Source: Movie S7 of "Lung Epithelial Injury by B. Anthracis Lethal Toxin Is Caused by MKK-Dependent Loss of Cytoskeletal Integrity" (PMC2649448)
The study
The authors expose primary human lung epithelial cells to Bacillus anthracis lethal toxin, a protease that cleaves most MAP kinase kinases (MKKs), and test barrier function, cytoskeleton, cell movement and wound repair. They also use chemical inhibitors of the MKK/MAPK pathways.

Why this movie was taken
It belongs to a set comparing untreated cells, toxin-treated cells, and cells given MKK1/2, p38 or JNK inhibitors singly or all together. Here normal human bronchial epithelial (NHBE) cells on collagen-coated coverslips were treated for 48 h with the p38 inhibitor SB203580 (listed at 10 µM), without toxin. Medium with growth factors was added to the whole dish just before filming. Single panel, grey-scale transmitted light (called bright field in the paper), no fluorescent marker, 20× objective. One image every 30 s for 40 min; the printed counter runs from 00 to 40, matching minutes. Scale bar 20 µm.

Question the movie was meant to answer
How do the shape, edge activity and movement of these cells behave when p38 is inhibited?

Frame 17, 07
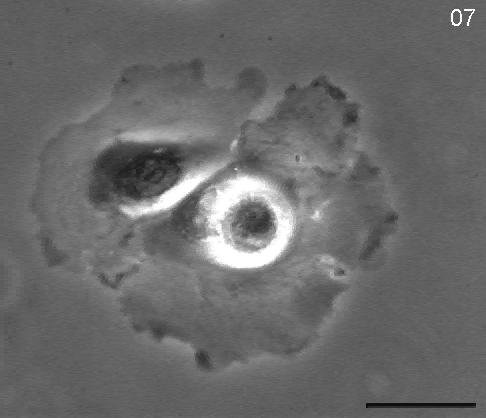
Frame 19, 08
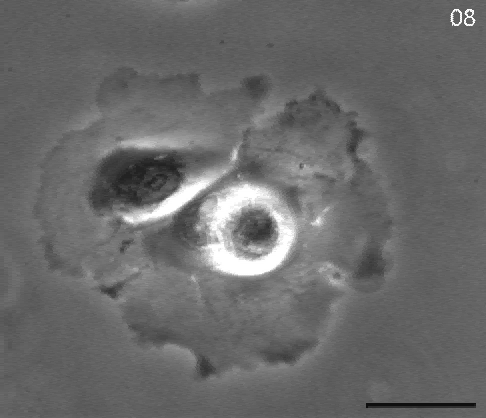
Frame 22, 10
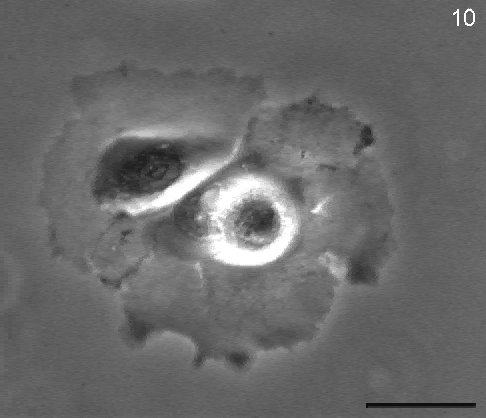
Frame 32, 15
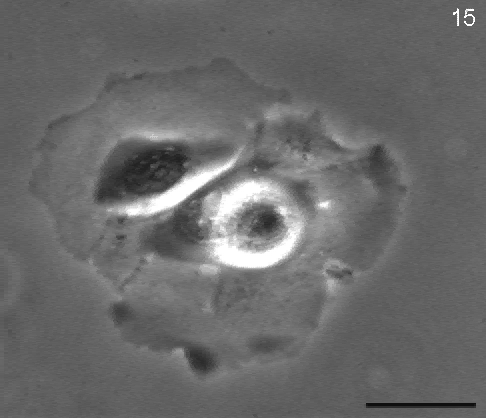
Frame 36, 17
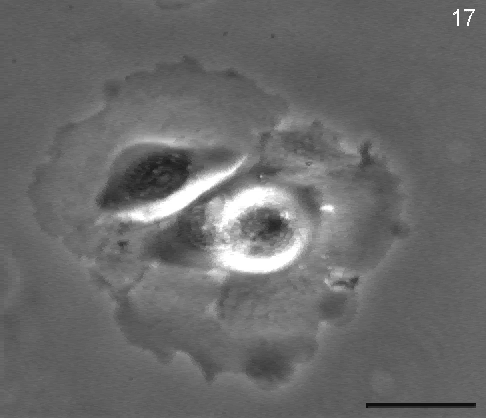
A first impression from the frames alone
A moving internal edge suggests overlapping lamellae and a hidden third cell. Frames: a short bright streak appears inside this lamella near 17-19. By 23-33 it continues as a line bounding a more textured patch, and it persists as a curved bright-dark seam to the end while shifting by roughly 10-13 µm toward the rounded cell's outer side, somewhat more than the bodies creep. A dark low mass beside the rounded body and a separate scalloped patch near the low cell (39-46) have no clear owner. Inference: one lamella is sliding over or under another, and the dark mass may be the body of a third cell. Then part of what looks like one cell's edge behaviour is a tug between two cells. A stable dorsal fold is the alternative.

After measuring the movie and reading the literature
Moving inner cell edge; third cell unproven
In one film of touching lung cells, a line inside the thin skirt really does sweep about 13 µm sideways in half an hour, faster than the bodies or the material around it, but which cell owns it, and whether a third cell is hidden, cannot be told from this film.

What could not be tested comes first. Nothing in this phase-contrast movie measures height, labels membranes or counts nuclei reliably, so layering and ownership remain inference. There is one event in one p38 movie.

The line itself is real. After removing stage jitter with two dust specks, I followed it at four heights: it sweeps 12.4-13.3 µm sideways in 29 minutes. Registered, the two nuclei and the dark mass move only 3.1-3.8 µm sideways. Texture on either side also moves more slowly, clearly so after the first third of the track, and the same method recovers the line's own speed. It is therefore not a fold passively carried along. It starts earlier than reported, beside the body within five minutes, and lengthens outward until about frame 28.

An edge or step between two sheets fits best. The patch side is darker at first. But the patch does not narrow steadily: it is about 113 pixels wide at frame 23, 123 at 43, 52 at 73 and 72 at 81. Its rougher texture was also there before the line was complete.

Does the line need two or three cells? Two of five sister movies show inner lines in cells with one visible nucleus: S4 and S8. Only one of those lines moves. S8's travels 6-7 µm in 17.5 minutes, partly shared with its nucleus and with a debris mark; S4's two lines stay within about a micrometre. Two of five, S6 and S8, also show a dark lump without a nucleus beside the nucleus. So one cell can make both features. Against this, S7's dark mass moves down 40 pixels, near the low cell's nucleus (35) and well beyond the rounded nucleus (22). That keeps a third body open at about 25-30%, though no nucleus is visible in the mass and the halo could hide one. Overlap with the visible neighbour is less likely, because a separate line already marks that border.

The authors print a frame with the seam in Figure 4B and the passages read do not discuss it. Figure S4 does not show this treatment. The nearest paper opened describes travelling circular dorsal ruffles, which are closed rings; another describes lamellipodia-like protrusions between monolayer cells. What is left is one well-measured example, not a mechanism.

The useful caution is modest: this movie shows at least two touching cells, so its edge behaviour cannot be credited to p38 inhibition in a lone cell. Membrane mosaics, a DNA dye and confocal sections would decide.

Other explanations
(1) Overlap of the two visible cells' lamellae: about 15%. For: they touch. Against: a separate line already bounds the low cell's scalloped patch from about frame 22. 
(2) Hidden third cell with its own lamella: about 25-30%. For: sharply bordered dark mass whose downward motion (40 px) differs from the rounded nucleus (22 px). Against: no visible nucleus; look-alikes in 2 of 5 sister movies. Sideways the mass and nucleus agree (20 and 21 px). 
(3) Stable dorsal fold carried along: about 5%. For: it persists. Against: outruns bodies 3-4 fold sideways and, later, texture over 2 fold. 
(4) Travelling actin ruffle: about 10%. For: growth factor was just added; circular dorsal ruffles appear as phase-contrast minima and travel. Against: open, thin, one-way for 29 min. 
(5) Border of granular thick cytoplasm: about 10%. For: texture precedes the line. Against: sharp step with a hooked end. 
(6) Drift, focus or halo artefact: under 3% after registration. 
Ownership and mechanism rivals overlap, so figures do not sum to 100.

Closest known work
Nearest opened: PMC4289068, circular dorsal ruffles in fibroblasts. Same: dark phase-contrast lines travelling inside a cell. Differs: closed rings growing from points and shrinking back. 
PMC10173786 (opened): lamellipodia-like protrusions at MDCK junctions; mentions cryptic lamellipodia at the basal side of sheets. Differs: contacts between monolayer cells, no moving seam in a small group. 
PMC8784505 (abstract only): JAM-A and cryptic lamellipodia. 
Searches for same-cell lobe contact found no match; they cover titles and abstracts of open papers only. Left as new: one measured example of an open inner seam sweeping about 13 µm; no new mechanism.

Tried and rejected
Phase correlation of background strips gave inconsistent drift; replaced by dust specks. Texture SD as proof of a second layer: rejected, it predates the line and halo spoils it late. S6/S7 darkness ratio: sampling was badly placed, unused. Unregistered body tracks: replaced by registered tracks, which removed the simple argument that mass and nucleus move as one. My earlier statement of steady patch narrowing from 123 px at frame 23 was wrong: 113 px there, 123 at frame 43, then uneven. Null paths drifted 0-30 px, so motion alone is not the evidence.

